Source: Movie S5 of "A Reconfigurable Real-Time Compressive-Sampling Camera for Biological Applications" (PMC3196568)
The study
The authors build a camera from a randomly addressable 64×64 pixel CMOS sensor. It reads a chosen set of pixels (region of interest, ROI) at high speed while scanning the full frame slowly. They test it on the heart and blood cells of live, nearly transparent water fleas (Daphnia).

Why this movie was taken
It is the high-speed ROI recording of blood cells in a live Daphnia, made in ROI tracking mode with a 40×, 0.75 NA objective and white light from above; no genotype, treatment or fluorescent label is mentioned. The ROI is 512 pixels, acquired at about 1572 fps and played back at 25 fps; a full-frame recording (Movie S4) was made simultaneously at 24.6 fps. The software redefines the ROI from the pixels that change most between successive full frames, with about 40 ms latency. The related figure shows differential images (frame subtraction, so brightness reports change) with the ROI in red; that the same display is used throughout this file is likely but not certain. Single panel; no clock or scale bar is given.

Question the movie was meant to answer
Can an ROI updated during acquisition follow moving blood cells at high speed, and how do the cells move?

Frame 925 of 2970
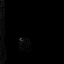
A water flea has an open circulation: a single-chambered, myogenic dorsal heart takes hemolymph in through ostia and pumps it out into body spaces, from which it returns to the heart (PMC7552287). Free hemocytes, the blood cells that take part in immune defence, ride in this fluid, so an unlabelled cell serves as a natural tracer of flow. In other recordings the Daphnia heart beats several times per second, so cells may surge and slow with each stroke. At about 1572 frames per second, the recording can resolve motion within a beat, provided the tracked region keeps up with the cell.

By this moment one small body, probably a hemocyte, has been carried steadily one way since the recording began, about 17 sensor pixels in 0.6 s, in surges separated by slower stretches. It is now slowing after a surge. A compact crescent with a dark hollow beside it stands out from faint noise; if this is a difference image, the crescent marks where the moving cell's refractile edge has changed the light, not its whole outline. The cell sits at the leading corner of its sampled patch, so it runs ahead of a region that follows with delay. The sampled strip farther away shows no distinct cell, and the black remainder is unread, so it may hold others.

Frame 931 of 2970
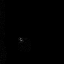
The hemocyte barely travels over these six frames, about 4 ms. Its bright edge stays in the leading corner of the sampled patch, shifted by no more than about a pixel. At the speed it has kept until now it would cover only a small fraction of a pixel in this time, so its apparent stillness does not mean that the fluid has stopped. In other recordings a Daphnia heartbeat lasts a few hundred milliseconds or less, so this interval is only a small slice of a cycle. Because the cell had just surged and is now slowing, a slackening phase of pulsatile flow is likelier than a cell held against a membrane.

The crescent has become two unequal spots around the same dark hollow, the lower one brighter. The pair lies roughly along the line of travel, so the spots probably mark the cell's leading and trailing sides in a difference image. Their uneven brightness could come from sub-pixel drift, a slight turn or noise. The distant strip dims evenly, as does the patch's background, which suggests changing light or readout rather than passing cells.

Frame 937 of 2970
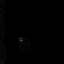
The hemocyte still seems to hold its place, about 8 ms after the first note, but this interval is too short to show its drift. A cell this small has almost no momentum of its own: viscous drag makes it follow the local fluid nearly at once. Its longer track gives roughly 30 sensor pixels per second here and falling, which would move it by only about a quarter of a pixel since the first note. The hemolymph around it is therefore slowing after a surge, not at rest, and nothing suggests that the cell is attached to a membrane.

The lower spot persists while the upper one and the link between them fade. That persistence makes pure noise a weaker explanation for the two-spot pattern, but the fading is too slight to show rotation. If this is a difference image, a cell that moves this little would nearly cancel against the immediately preceding frame, so the reference is probably older. The far strip brightens again without any distinct cell, fitting fluctuating light or readout.

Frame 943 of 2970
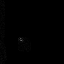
The hemocyte keeps drifting slowly in slackening flow, although the movement since the first note, less than half a pixel in about 11 ms, is at the limit of what can be seen. Its two-spot pattern stays in place, and the lower spot dims slightly while the upper one holds. The upper spot's fading reported last time has not continued, so it was probably flicker rather than the cell turning. The cell as a whole is fainter than during the preceding surge; in a difference image that is expected of a slower cell, which changes the light less.

The sampled patch has not moved either. It is redefined only about every 80 ms, once for two full-frame scans, and was last placed shortly before the first note. A cell surging at about 50 sensor pixels per second, as this one did earlier, would move some four pixels between updates, more than the one or two left ahead of it. At its present slower pace the cell can stay inside.

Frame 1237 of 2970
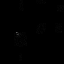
A pulse of hemolymph flow has carried the hemocyte along its space. The cell now lies about seven sensor pixels from its earlier place, roughly 190 ms later, a mean near 40 pixels per second, but it did not move evenly. It first kept slowing, to about 20 pixels per second, then surged at 40–50 through the middle of the interval, and has now nearly paused again. Its signal brightened during the surge and fades now, as expected if brightness reports change. Attachment to a still membrane is ruled out; a cell following pulsed flow fits best. The rhythm could come from the heart, though limb or body movement can also push hemolymph.

The travel points toward the corner the cell already occupied, so it leads a region that follows with delay. The patch has stepped after it at each update and has kept it in view, so tracking works, but with only a pixel or two of margin by the end of each step. The scattered new patches hold no distinct cell and fade together within milliseconds, too fast for a heartbeat and more like lamp or readout flicker.

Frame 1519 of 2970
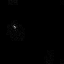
The hemolymph carries this hemocyte onward in another pulse. It has advanced about seven more sensor pixels in roughly 180 ms, so its mean speed is again nearly 40 pixels per second, but this average hides a near-pause at the start of the interval and then a surge of up to about 50–60. It is now slowing once more. Surges so far have come about 0.2 s apart and always point the same way, so pulsed one-way flow fits better than tissue swinging back and forth with the heart.

The cell's edge pattern changes from differently angled crescents to a compact oblique bar within 11 ms, while its position holds within about a pixel. Tumbling is an unlikely cause: with a speed difference of this size across a cell, shear would turn it only a few degrees in that time. The sampled background flickers about every 10 ms, so changing light or readout acting through subtraction is likelier.

Sampled fluid now extends several pixels ahead of the cell, so for this update it has a wider margin.

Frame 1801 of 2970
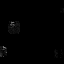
The first hemocyte has gone through a pause and is now in the next surge. It advanced only about four sensor pixels in roughly 180 ms, a mean near 20 pixels per second, because for much of the interval it crept at 10–15, and only near the end did it speed up to about 50. It is therefore moving fast at this moment, not slowly, and the low mean reflects which part of the pulse the interval caught. Over the latest 11 ms its ring-like edge breaks into stacked bars, probably from defocus, subtraction or flicker rather than tumbling.

A second bright body, probably another hemocyte, has occupied a separate sampled patch since early in the interval, so the camera is dividing its reading between two sites. It has moved about three pixels in the same general direction. Its signal fades and brightens together with the first cell's, so both probably feel the same flow pulse, although flow speed at each place may differ.

The wider margin ahead of the first cell did not last: it again lies near the leading edge of its patch.

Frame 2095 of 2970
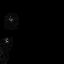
The hemolymph carries two hemocytes the same general way, and both pass from a surge into a lull and begin to speed up again. Over roughly 190 ms the leading cell advanced between four and five sensor pixels and the following one about seven or eight, narrowing the gap between them. The second body is therefore a carried cell rather than tissue.

The leader averages near 25 pixels per second, but it moved at 40–50 early in the interval and nearly stopped in the middle, at about 10. The follower averages near 40; it slowed to between 20 and 25 in the same lull without nearly stopping. A shared pulse explains when they slow, but not why the follower goes farther, so it probably rides a faster streamline, or the leader rubs a membrane or lies nearer a wall. The follower first drifted inward from the side of the view, then levelled off, so the two need not share one path.

The follower had reached the leading edge of its patch, mostly outside it, when the patch extended forward and recovered it. Both cells now have sampled fluid ahead of them, and the distant empty patches are gone.

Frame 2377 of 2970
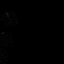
One more pulse of hemolymph carries both hemocytes the same way, and both are now back in a lull. Over about 180 ms the leader advanced about six sensor pixels, near 35 pixels per second, with a surge to about 55 and then a fall to about 20. The follower advanced some nine or ten, just over 50 on average, although it is partly cut off by its patch. The follower has thus kept outrunning the leader, and the gap has narrowed by about three more pixels. Because both cells share the same beat, pulse timing cannot explain that difference; a faster streamline for the follower, or drag on the leader, remains likely.

The follower now bends toward the side of the view that it came from. It ran ahead of its patch late in the surge and vanished from the reading for some tens of milliseconds, until the next update caught its edge again.

Both cells are near the leading edges of their patches. The leader's dimming is what slower movement gives if brightness reports change, and the follower's reflects that plus clipping, so neither shows a change in the cell itself.

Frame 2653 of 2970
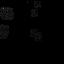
Another pulse has carried the leading hemocyte onward, and it is slowing again at the end. It advanced about seven sensor pixels in roughly 180 ms, near 40 pixels per second, with a surge to about 60 in the first half and a fall to about 20 now. Its brightest signal came with that surge. Each beat moves it on by several pixels, so changes between interval means partly reflect how much of a surge each interval catches.

The follower has left the view. It had run ahead of its patch, reappeared at the side border when the patch was redefined during the surge, and slid out there within about 40 ms. It was therefore carried sideways out of the field rather than stopping or fading into the background.

The leader now touches the front edge of its own patch, so its outline is clipped. It stays within about a pixel over the latest 11 ms while its edge pattern changes and all sampled patches brighten and dim together. That points to light or readout flicker acting through subtraction rather than tumbling, and flicker may also have drawn the new, cell-free patches.

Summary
A water flea's heart drives hemolymph through open body spaces, where free hemocytes travel with it and trace the flow. Over about 1.1 s (frames 925 to 2653), one small body, probably a hemocyte, moved about 36 sensor pixels in one general direction, averaging near 33 pixels per second. It moved in pulses: surges of about 45–60 pixels per second alternate with lulls of about 10–25, roughly every 0.22 s (about 4.5 per second). Its signal brightens in each surge and fades in each lull, as expected if brightness reports change.

A second probable hemocyte was sampled from about frame 1556. It brightened and faded with the leader but went farther in each beat, then slid out at the side of the view by about frame 2540. The intervals between most of the notes (about 180–190 ms) are close to one beat, so their means alone hid the pulses.

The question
The movie largely answers it. The updated region follows moving cells: the sampled patch steps after the leader throughout, and two cells are sampled at once from about 1556. The patch is redefined about every 80 ms, once per two full frames, so a surging cell can cover four or five pixels between updates. The leader often reaches the front edge, and the follower was lost and recovered twice before leaving the field. Empty patches take up some of the sampling.

The simultaneous full-frame recording (Movie S4) shows the same two cells on the same paths. The leader's crossing takes about 44 full frames there, which confirms that each frame here lasts about 0.64 ms. Cells there keep the same general direction at very different speeds: about 31 to 99 pixels per second in 20 tracked crossings, with this leader the slowest. Cell identity, physical speed and the source of the pulse remain unproven.

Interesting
1. The pulsed advance probably means that rhythmic pressure reaches this space, with little flow between strokes. I am confident of the rhythm, less so of its source. A rate near 4.5 per second lies within reported Daphnia heart rates (about 264 per minute at 15 °C and 546 at 35 °C; PMC7552287), but thoracic limbs also beat at a similar rate (about 226 per minute; PMC6570677). Recording heart, limbs and cells together would show which one the surges follow, and cooling, which slows the heart, should lengthen the lulls.

2. The follower outpaced the leader through shared beats, so pulse timing cannot explain the difference. Different streamlines, nearness to a wall or brief membrane contact are possible, and the wide range of speeds in Movie S4 favours a sheared flow with fast and slow lanes. I am confident of the difference, but not of its cause. Mapping many cells at several focal depths, together with the membranes, would separate these.

3. The cells' edge patterns change within milliseconds while their positions hold. The sampled background flickers about every 10 ms, so flicker and movement acting through subtraction are likelier than tumbling or deformation, but I cannot exclude slower turning over longer intervals. Raw frames under stabilised light, with a fixed bead as control, would test this.

